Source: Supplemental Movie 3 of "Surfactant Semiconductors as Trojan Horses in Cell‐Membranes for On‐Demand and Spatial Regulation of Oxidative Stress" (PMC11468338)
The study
The authors made AcYF, a surfactant with a fullerenol head and acridine-yellow side chains that self-assembles in water. They add it to Caco-2 cells, a human intestinal epithelial line, and test its effects on the cells and on oxidative stress in the dark and under light.

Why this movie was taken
It is one of three live recordings (no surfactant, low dose, high dose) used to check how cells behave with the compound. Here AcYF is present at high concentration, above the level at which it self-aggregates, for 24 h. Imaging is by a 3D holo-tomographic microscope (Nanolive). The picture is a single greyscale panel; this method generally needs no stain, and brightness generally follows refractive index, so bright objects are not a specific AcYF signal. The printed clock runs from 00:00:00 to 23:50:00 over 287 frames, about 5 min apart. Scale bar 20 µm. The file is matched to the high-dose movie by its caption; the frames carry no treatment label.

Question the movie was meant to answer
What do the shape, movement and behaviour of Caco-2 cells look like over about a day with this dose of AcYF?

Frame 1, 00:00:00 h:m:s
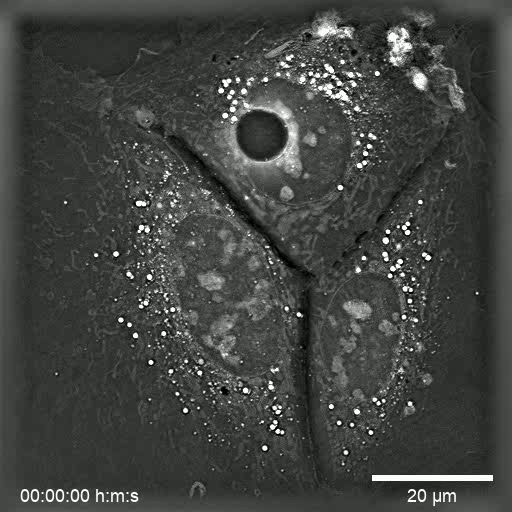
These are Caco-2 cells, human intestinal epithelial cells that normally spread, adhere to their neighbours and, once confluent, build a polarised barrier. The label-free contrast follows refractive index: lipid-rich bodies are bright and watery compartments dark. The experiment asks whether a day with aggregated AcYF disturbs cell shape, contacts, organelles or survival. The surfactant could insert into membranes, be endocytosed or alter oxidative balance, but no signal here identifies it.

At the start, three flat, well-spread cells meet at a three-way junction, separated by narrow dark clefts, so they are closely apposed but perhaps not tightly sealed. All appear to be in interphase: each has a smooth nuclear outline, and denser bodies inside, probably nucleoli, with no condensed chromosomes. Thread-like mitochondria run through the cytoplasm, and bright round granules, probably lipid droplets with smaller lysosomes or endosomes, gather around the nuclei.

The upper cell differs: a watery vacuole about 8 µm wide, rimmed by dense material, overlaps or presses into its nucleus. It could be a swollen endosome or an intracellular lumen, which Caco-2 cells are known to form; one frame cannot link it to AcYF. Dense clumps at this cell's outer edge could be cell remnants or surfactant aggregates. No cell is rounded or blebbing.

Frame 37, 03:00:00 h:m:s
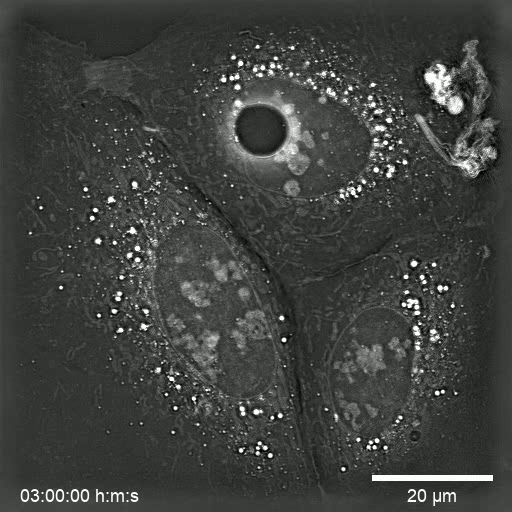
The three cells remain alive-looking and active, remodelling their shared borders without rounding, blebbing or entering mitosis. The upper cell broadens and its border swings toward the right-hand neighbour, whose nucleus shifts away from the junction. Meanwhile the dark clefts thin, most clearly between these two cells, suggesting closer apposition or overlapping margins; one optical slice cannot prove a tighter seal.

The upper nucleus lengthens sideways, probably as the cytoskeleton pulls during spreading. Its lipid-like granules gather progressively along its outer side, while its internal bodies keep their arrangement around the vacuole, so this is cytoplasmic transport rather than nuclear rotation. The vacuole neither swells nor collapses, arguing against rapid osmotic failure.

One dense clump, trailing a rod, travels nearly 30 µm around this cell's periphery, slipping between the granule field and the outer clumps, which shift only about 8 µm. Such a selective path suggests that the cell carries it on its surface rather than that all the material drifts, though uptake is not excluded. Thread-like mitochondria persist, so early gross toxicity is not evident.

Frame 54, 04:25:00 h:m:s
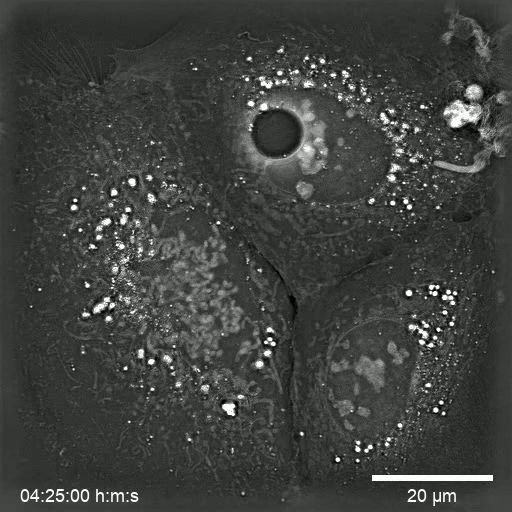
The left-hand cell enters mitosis. Its nuclear outline and nucleolus-like bodies persist until about 03:55. By 04:10 those bodies blur and the nucleus turns grainy. By 04:25 dozens of short, separate rods fill its place and no continuous envelope remains, fitting condensed chromosomes in prometaphase. Mitotic kinases, chiefly CDK1, are known to drive condensation, nucleolar disassembly and envelope breakdown. The chromosomes have not aligned, and no spindle can be resolved.

The cell is still flat, but its scattered lipid-like granules gather closer to the chromosomes. Fine fibres now radiate from near its upper margin, probably retraction fibres, suggesting rounding is beginning. Its border with the upper cell becomes fainter, while a small gap remains at the three-way junction.

Both neighbours stay in interphase, and the upper cell's vacuole keeps its size. So this dose has not blocked mitotic entry in this cell; whether it can complete division is still open. The dense clumps separate and shift outward, with no clear uptake.

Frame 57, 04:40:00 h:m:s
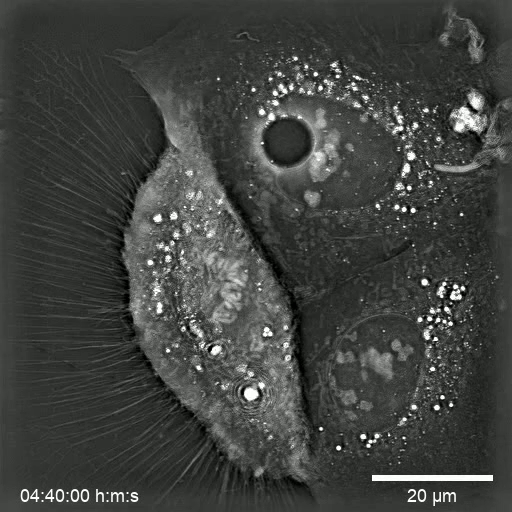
The left-hand cell advances through prometaphase and rounds up, so this dose has not stopped its spindle machinery or cortex from working. By 04:30 its scattered chromosomes gather into an arc, arms pointing outward and the concave side facing the granule-rich cytoplasm. This fits microtubule capture around a forming spindle, possibly near a pole, though no spindle is resolved. By 04:40 they form a shorter, tighter band, not yet a clear metaphase plate.

Rounding lags slightly, then runs fast: the free edge retreats roughly 15 µm between 04:30 and 04:40, leaving a fan of retraction fibres. In other cells, adhesion disassembly and RhoA-driven cortical contraction cause this, while the fibres keep anchorage for re-spreading. The cytoplasm brightens as it becomes thicker or denser, and the mitochondrial threads fade, through fragmentation or displacement from the slice.

Dark gaps widen along both neighbours, but contact persists at places. Both neighbours stay in interphase, and the vacuole keeps its size.

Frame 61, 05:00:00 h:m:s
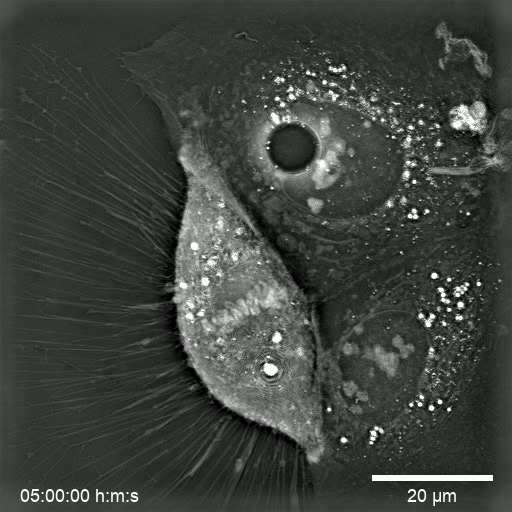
The left-hand cell reaches metaphase, or very nearly, about 30 min after its chromosomes first appeared as separate rods. Its upright chromosome band loosens and reorients between 04:45 and 04:50, and by 04:55 to 05:00 it forms an oblique plate about 14 µm long across the cell. Granule-poor zones open on both sides, probably where a bipolar spindle excludes organelles, although no microtubules are resolved. Kinetochore attachments and motor proteins are known to drive such alignment. The AcYF dose has therefore not prevented chromosome congression here, but sister separation, which the spindle checkpoint controls, has yet to occur.

Rounding continues more slowly: the free edge retreats about 8 µm in 20 min, lengthening the retraction fibres. The cell stays tapered, still held at its two ends, and the plate lies roughly across its long axis, predicting division along it. In other cells, shape and retraction-fibre tension help orient the spindle.

Both neighbours remain in interphase, and the vacuole is unchanged.

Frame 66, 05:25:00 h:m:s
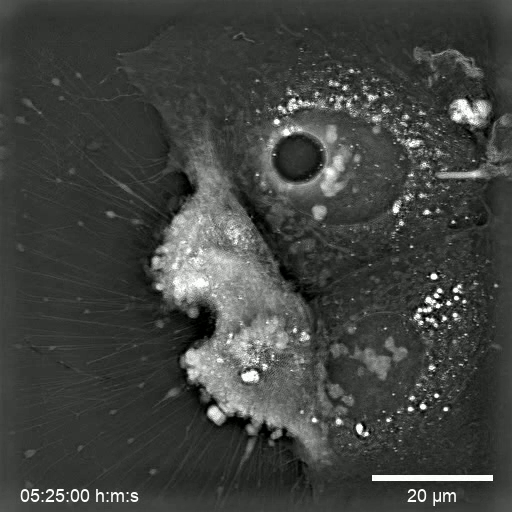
The left-hand cell passes its spindle checkpoint, separates its sister chromatids and starts cytokinesis. Its metaphase plate holds until 05:10. By 05:15 two parallel chromosome sets lie about 6 µm apart, roughly doubling by 05:20, although the upper set is less distinct. In other cells, APC/C-triggered separase cuts cohesin and spindle forces pull the sisters apart. The sets move along the cell's long axis, as predicted.

The free edge dents by 05:20, then furrows sharply, leaving about 15 µm of the original 22 µm width by 05:25. The spindle probably directs RhoA to build an actomyosin ring there. The side facing the neighbours barely indents, perhaps because contacts resist it. A few small blebs, up to about 2 µm, bulge beside the plate at 05:05 to 05:10 and are gone by 05:15, so the rounded cell's cortex already gives way locally in metaphase. A larger crop covers the lower pole at 05:20, then both poles; its link to anaphase favours normal pressure release during division over toxic injury.

The retraction fibres thin and bead as tension or membrane supply changes. Both neighbours stay in interphase. AcYF has not blocked anaphase here, but abscission remains untested.

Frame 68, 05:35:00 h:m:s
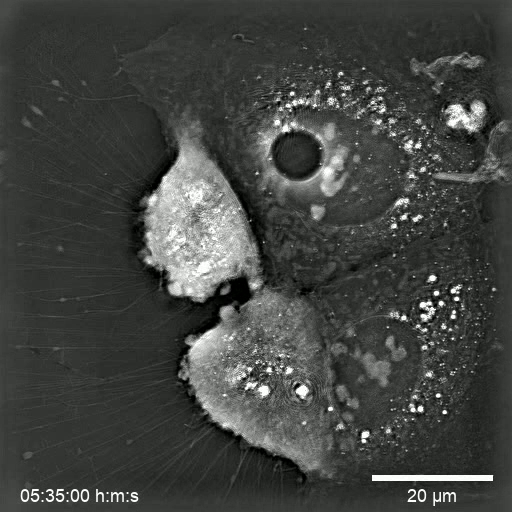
The dividing cell nearly completes furrow ingression, producing two daughters joined at their neighbour-facing side. The remaining neck narrows from about 15 µm to 6 µm by 05:30 and roughly 2 to 3 µm by 05:35. This fits sustained actomyosin ring contraction. The furrow closes almost entirely from the free side, ending beside the junction between the two neighbours, which supports the earlier idea that contacts anchor the other side. In other epithelia, adhesion to neighbours similarly skews the ring. No midbody is resolved, so abscission is unproven.

Blebs crowd both daughters at 05:30, then largely subside in the lower one, whose edge smooths as it becomes broader and less dense, probably beginning to flatten. The upper daughter stays compact and blebbed. This decline further favours transient cortical pressure release over toxic injury. The lower daughter holds the largest lipid-like bodies, suggesting unequal organelle inheritance.

Neither daughter shows a clear nuclear outline yet. Both neighbours remain in interphase, with the vacuole unchanged.

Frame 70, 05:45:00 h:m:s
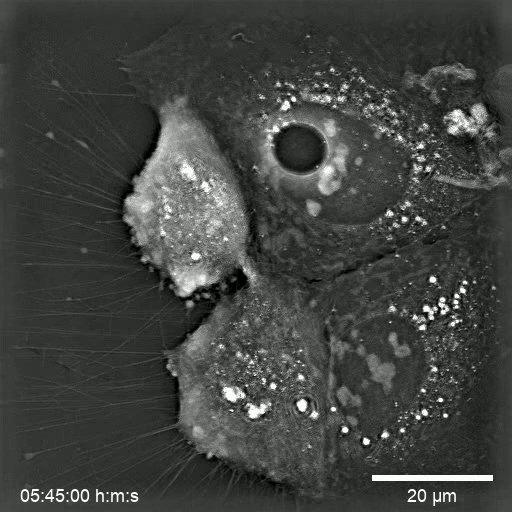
The division moves from furrowing to post-mitotic spreading, with the two daughters still joined. Ingression has slowed: the neck beside the neighbours stays about 2 µm wide but draws out into a short bridge as the daughters' facing edges separate. In other cells, a compacted midbody forms here and ESCRT-III cuts it much later, often after an hour or more, so a persisting bridge is not evidence of failure; no midbody is resolved.

Both daughters expand a few micrometres back along the retraction fibres, and their cytoplasm dims, fitting thinning as the cortex relaxes and integrin adhesions probably re-form. The lower daughter leads, its border with the right-hand neighbour sharpening into a fine line. The upper daughter, compact until now, broadens at its tapered end. Its edge smooths near the furrow by 05:40, then turns lumpy again by 05:45, so its cortex is still unsettled; these could be blebs or early ruffles.

Neither daughter shows a definite nuclear envelope. Both neighbours remain in interphase, with the vacuole unchanged, though the cleft between them reopens slightly.

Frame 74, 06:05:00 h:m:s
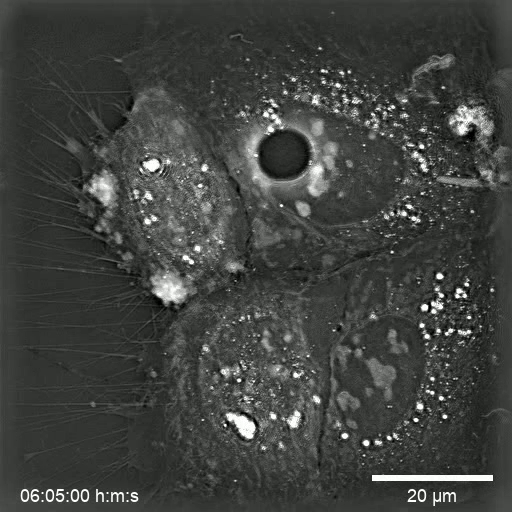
The daughters now re-spread toward an interphase shape, and the lower one still leads. By 05:55 it has flattened, its cytoplasm dims, and it covers most of the gap beneath its sister. By 06:05 a thin, faint sheet reaches several micrometres beyond its former free edge. An oval outline becomes visible amid its granules from about 05:55, with small nucleolus-like bodies inside by 06:05. This suggests nuclear envelope reassembly and chromatin decondensation, about 50 min after anaphase, though overlying granules obscure the boundary.

The upper daughter follows, advancing roughly 6 to 7 µm. Small membrane webs fill in around its retraction fibres, supporting their role as re-spreading tracks, probably with actin protrusion and new integrin adhesions. Its surface lumps condense into two persistent dense clusters, probably folded membrane or blebs, while the body between them thins. A small bright nub remains near the old bridge, so abscission is unresolved.

The upper neighbour's vacuole and nucleus shift together by 2 to 3 µm toward the daughters, without swelling.

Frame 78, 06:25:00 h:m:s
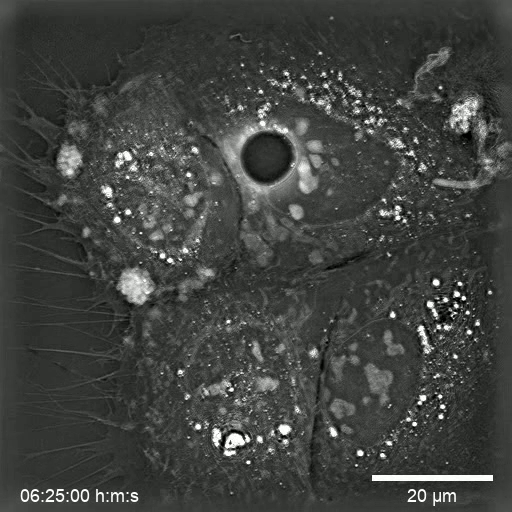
Both daughters now rebuild interphase nuclei while they re-spread, and the upper one is catching up. Its nucleolus-like bodies sharpen from about 06:15, and by 06:25 an oval granule-rimmed region surrounds them, about 70 min after anaphase. This fits envelope reassembly and renewed rRNA transcription, though neither is directly visible. In the lower daughter, similar bodies grow more distinct and its largest lipid-like bodies settle along the nuclear margin, making the earlier reading of a re-forming nucleus firmer.

Both free edges advance roughly 5 to 8 µm, with triangular membrane webs at fibre bases, consistent with actin protrusion along retained adhesions. The upper daughter also flattens a smooth, organelle-poor zone beside its neighbour. Its dense clusters move outward with the edge and stay compact, making simple blebs less likely; folded or microvillus-rich membrane is possible.

The bridge-associated nub shifts away from the three-way junction along the daughters' border, so abscission remains unresolved. The neighbour's vacuole moves another 3 µm daughterward without swelling, while clefts locally widen.

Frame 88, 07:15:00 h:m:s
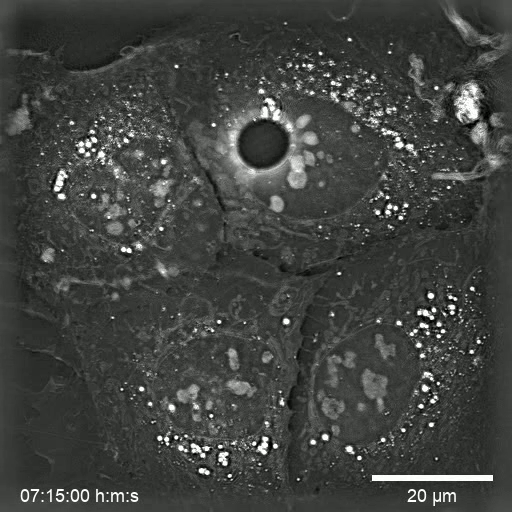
Both daughters largely restore their flat interphase form, two hours after anaphase. Their edges advance roughly 8 to 10 µm, and by 07:15 thin sheets have replaced most retraction fibres, as expected when actin-driven protrusion and new adhesions turn tethers into broad attachment. The upper daughter's lower dense cluster stays compact until about 06:50, then loosens and shrinks to a small remnant by 07:15. This strengthens the folded-membrane interpretation: stored surface probably unfolds to feed spreading.

The lower nucleus gains a smooth oval outline with sharper nucleolus-like bodies; the upper nucleus follows, still crossed by a granule row that may mark a groove. Thread-like mitochondria return in both daughters. The lower daughter's "largest" lipid body breaks into many droplets from 06:40, so it was probably a clump, weakening my unequal-inheritance suggestion.

Contacts remain unsettled: the lower daughter's cleft with its right-hand neighbour widens, spanned by thin strands, probably retained adhesions. Abscission stays unresolved, and the vacuole does not swell.

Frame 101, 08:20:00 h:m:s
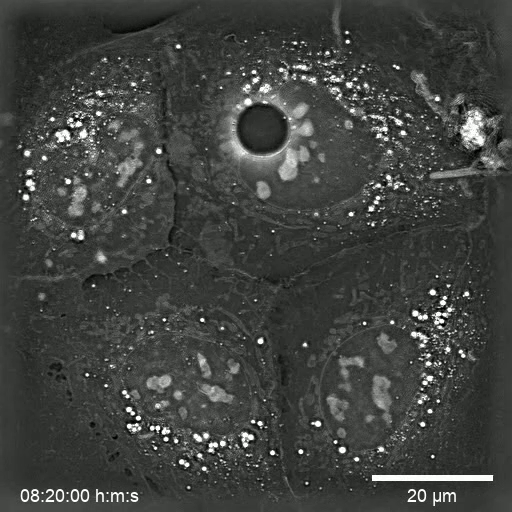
With mitosis over, the cells re-pack their borders, and the upper neighbour gains ground between the daughters. Slits along that neighbour's border with the lower daughter, beside the three-way corner, merge into a gap about 5 to 6 µm long by 07:30 to 07:35. By about 08:00 the neighbour's thin margin fills it, and by 08:20 the corner has moved about 8 µm toward the upper daughter. The upper daughter's nucleus moves 5 to 6 µm the same way, suggesting whole-cell movement, probably by crawling and new protrusion rather than cortical collapse.

Contacts mature unevenly. The lower daughter's cleft with its right-hand neighbour narrows to a fine line, while the daughters' shared border opens into a scalloped cleft crossed by strands, probably retained adhesions under tension. The suspected bridge remnant travels with the upper daughter and now lies inside its margin, so abscission has probably happened, though the cut was not seen.

The upper daughter's nuclear edge sharpens, and its nucleolus-like bodies appear fewer and longer, probably through fusion. The upper neighbour's vacuole and nucleus drift back about 2.5 µm together, and the vacuole does not swell.

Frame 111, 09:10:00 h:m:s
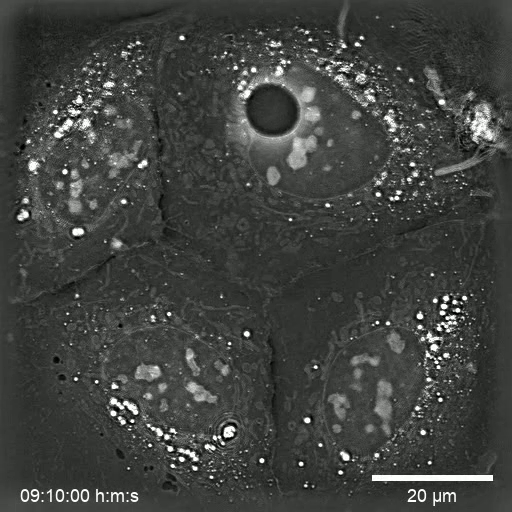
The daughters now re-close their shared border, so the recent gap was reversible. Its scallops and crossing strands largely disappear by about 08:45, leaving a narrow, straighter cleft by 09:10. Renewed protrusion and cadherin adhesion probably pull the margins together, though a seal is not shown. The lower daughter's cleft with its right-hand neighbour does the opposite: nearly closed at 08:20, it reopens midway as a slit by about 08:45, so closing one border does not mean all the contacts have matured. The upper neighbour's advance slows, its corner between the daughters shifting only about 2 µm.

In that neighbour, vacuole and nucleus move together about 3.5 µm away from the lower cells, without swelling. Its cytoplasm shows more short, rounded and loop-like profiles from about 08:55, possibly fragmented mitochondria or vesicles; a focal shift could also expose them, so stress is unproven. In the lower daughter, some lipid-like bodies gather into one compact, strongly refracting mass, by clustering or fusion.

The rod outside curves by 08:55, as it did before the division, after lying nearly straight in between; this favours a flexible fibre bundle over a rigid crystal.

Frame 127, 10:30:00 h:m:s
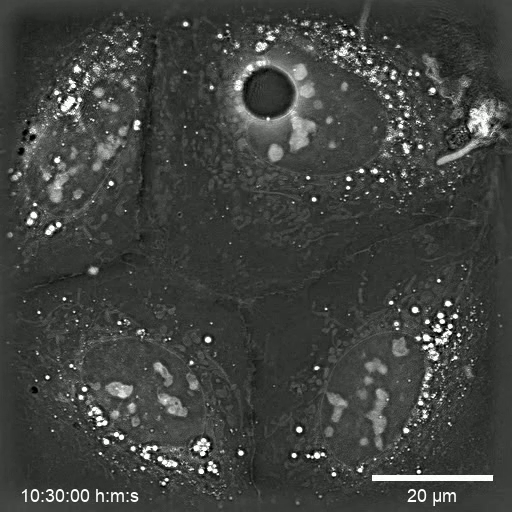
The cells keep re-packing as a connected sheet, and the upper and right-hand neighbours gain ground at the daughters' expense. Both corners where borders meet shift about 4 µm toward the daughters, whose nuclei move the same way: about 5 µm in the lower daughter and 3 µm in the upper, which narrows. Coordinated crawling and border tension probably drive this. The lower daughter's cleft with its right-hand neighbour narrows, while the upper daughter's cleft with the upper neighbour darkens along more of its length.

In the upper neighbour, nucleus and vacuole move 3 to 4 µm away from the lower cells, without swelling. Its short, rounded mitochondria-like profiles persist beside long threads, so there is no clear progressive fragmentation.

The lower daughter's compact lipid-like mass resolves into separate droplets, favouring clustering over the fusion I allowed. The suspected bridge remnant now lies on the daughters' border, weakening my claim that it was inside the upper daughter. Small watery vesicles come and go at the daughters' outer margins, possibly macropinosomes.

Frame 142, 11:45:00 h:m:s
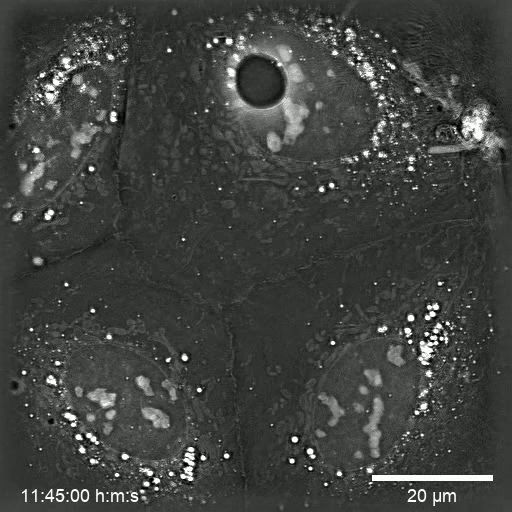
The daughters keep moving outward, the upper and right-hand neighbours take up the ground they leave, and all four cells stay flat, connected and in interphase. The daughters' nuclei move about 4 µm, while the corner between them and the upper neighbour moves about 5 µm. The right-hand nucleus shifts only about 2 µm, so the cells are separating and shared drift cannot explain it all. Crawling of the daughters toward space that was open after the division, pushing by the neighbours, or both would look like this.

The suspected bridge remnant stays put until about 10:40, then slides some 9 µm along the daughters' border, away from that corner and farther than either nucleus. This favours a released midbody on or between cell surfaces, strengthening the case for abscission, though its identity is unproven.

The lower daughter's cleft with its right-hand neighbour fades to a fine line. Its lipid-like bodies bunch tightly at 10:40, then separate into a column of droplets, again favouring reversible clustering. The upper neighbour's vacuole does not swell, and mitochondrial threads persist beside rounded profiles, so progressive injury is not evident.

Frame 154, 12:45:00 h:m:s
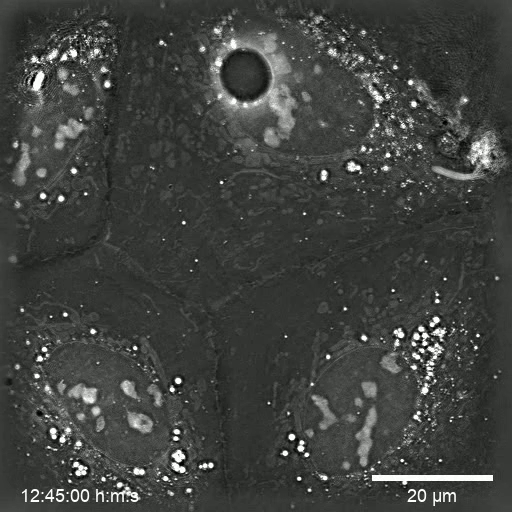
The daughters keep moving outward, and the upper cell briefly opens and refills watery spaces in its thin margin. The corner between daughters and upper neighbour, the lower daughter's nucleus and the upper neighbour's vacuole all shift about 2.5 to 3 µm the same way, so some shared drift is possible; the right-hand nucleus moves less, about 1.5 µm. Near the outer end of its border with the right-hand cell, dark spaces appear in the upper cell's margin from about 12:05, reach roughly 6 µm long at 12:25 and nearly vanish by 12:35. The border line runs unbroken beneath them, so the contact itself does not visibly part. Transient holes in a thin lamella or fluid-filled vacuoles would both look like this, and either is resealed within half an hour.

In the upper neighbour, lipid-like bodies leave their tight perinuclear arc and spread outward, while a few assemble into a ring under the nucleus by 12:35, then tighten, fitting motor-driven transport. Rounded profiles look more prominent, but threads persist and the vacuole does not swell.

The upper daughter gains an intensely refracting elongated body by 12:25, perhaps packed lipid; AcYF cannot be assigned.

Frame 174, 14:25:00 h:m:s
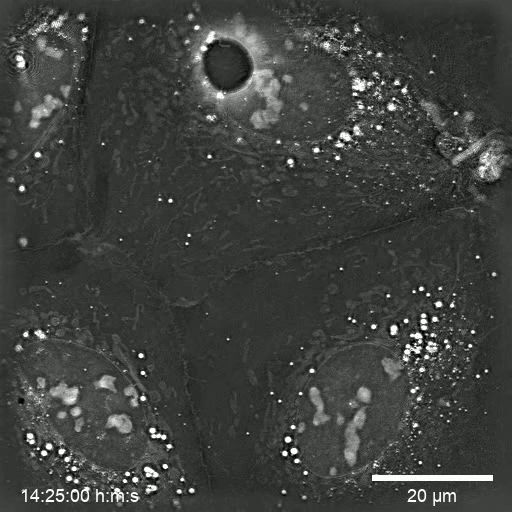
The right-hand cell now spreads over ground left by the lower daughter, while the upper cell's border follows the upper daughter outward. The corner between upper cell, lower daughter and right-hand cell moves about 5 to 6 µm toward the daughter, but the right-hand nucleus follows only about 1.5 µm. That excess over shared drift fits protrusion and border tension rather than whole-cell displacement. The daughters' nuclei retreat about 5 µm (upper) and 3 µm (lower), by their own crawling, by pushing, or both. The upper daughter's cleft broadens, whereas the border between the upper and right-hand cells sharpens into a continuous line from about 13:50, suggesting a straighter, more tensed contact.

In the upper cell, the paired lipid-like clusters under the nucleus separate, string along its margin by 13:50, then regroup outward, again fitting reversible motor-driven transport. Small granules fan out between fine striations, perhaps actin bundles. Mitochondria-like profiles now look more thread-like, weakening concern about progressive fragmentation; the vacuole moves about 3.5 µm without swelling.

The upper daughter's intensely refracting body becomes smaller and rounder, through dispersal or turning. All four cells remain in interphase.

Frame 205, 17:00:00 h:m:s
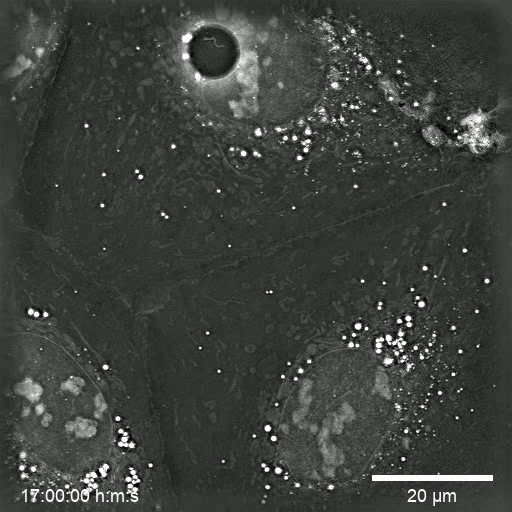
The upper and right-hand cells keep taking ground from the daughters, whose nuclei retreat at much the same pace as before, about 2 to 3 µm per hour. The corner between the daughters and the upper cell moves about 9 µm, while that cell's vacuole and nucleus follow only about 3 µm, so the advance exceeds shared drift and fits margin protrusion. The daughters' nuclei retreat roughly 6 µm (lower) and 8 µm (upper), carrying the upper daughter partly out of view. The upper and right-hand cells' border straightens and its outer end swings toward the upper cell, suggesting a tensed contact.

In the right-hand nucleus, the nucleolus-like bodies gradually soften from about 15:40 into broad, grainy patches. Early mitotic preparation is possible, but the envelope persists, no rods form, and the upper nucleolus-like bodies also soften, so a focal change remains plausible.

The upper cell's large lipid-like bodies leave its outer perinuclear cluster and collect under the nucleus, again fitting motor-driven transport. Its vacuole does not swell, and no cell rounds or blebs.

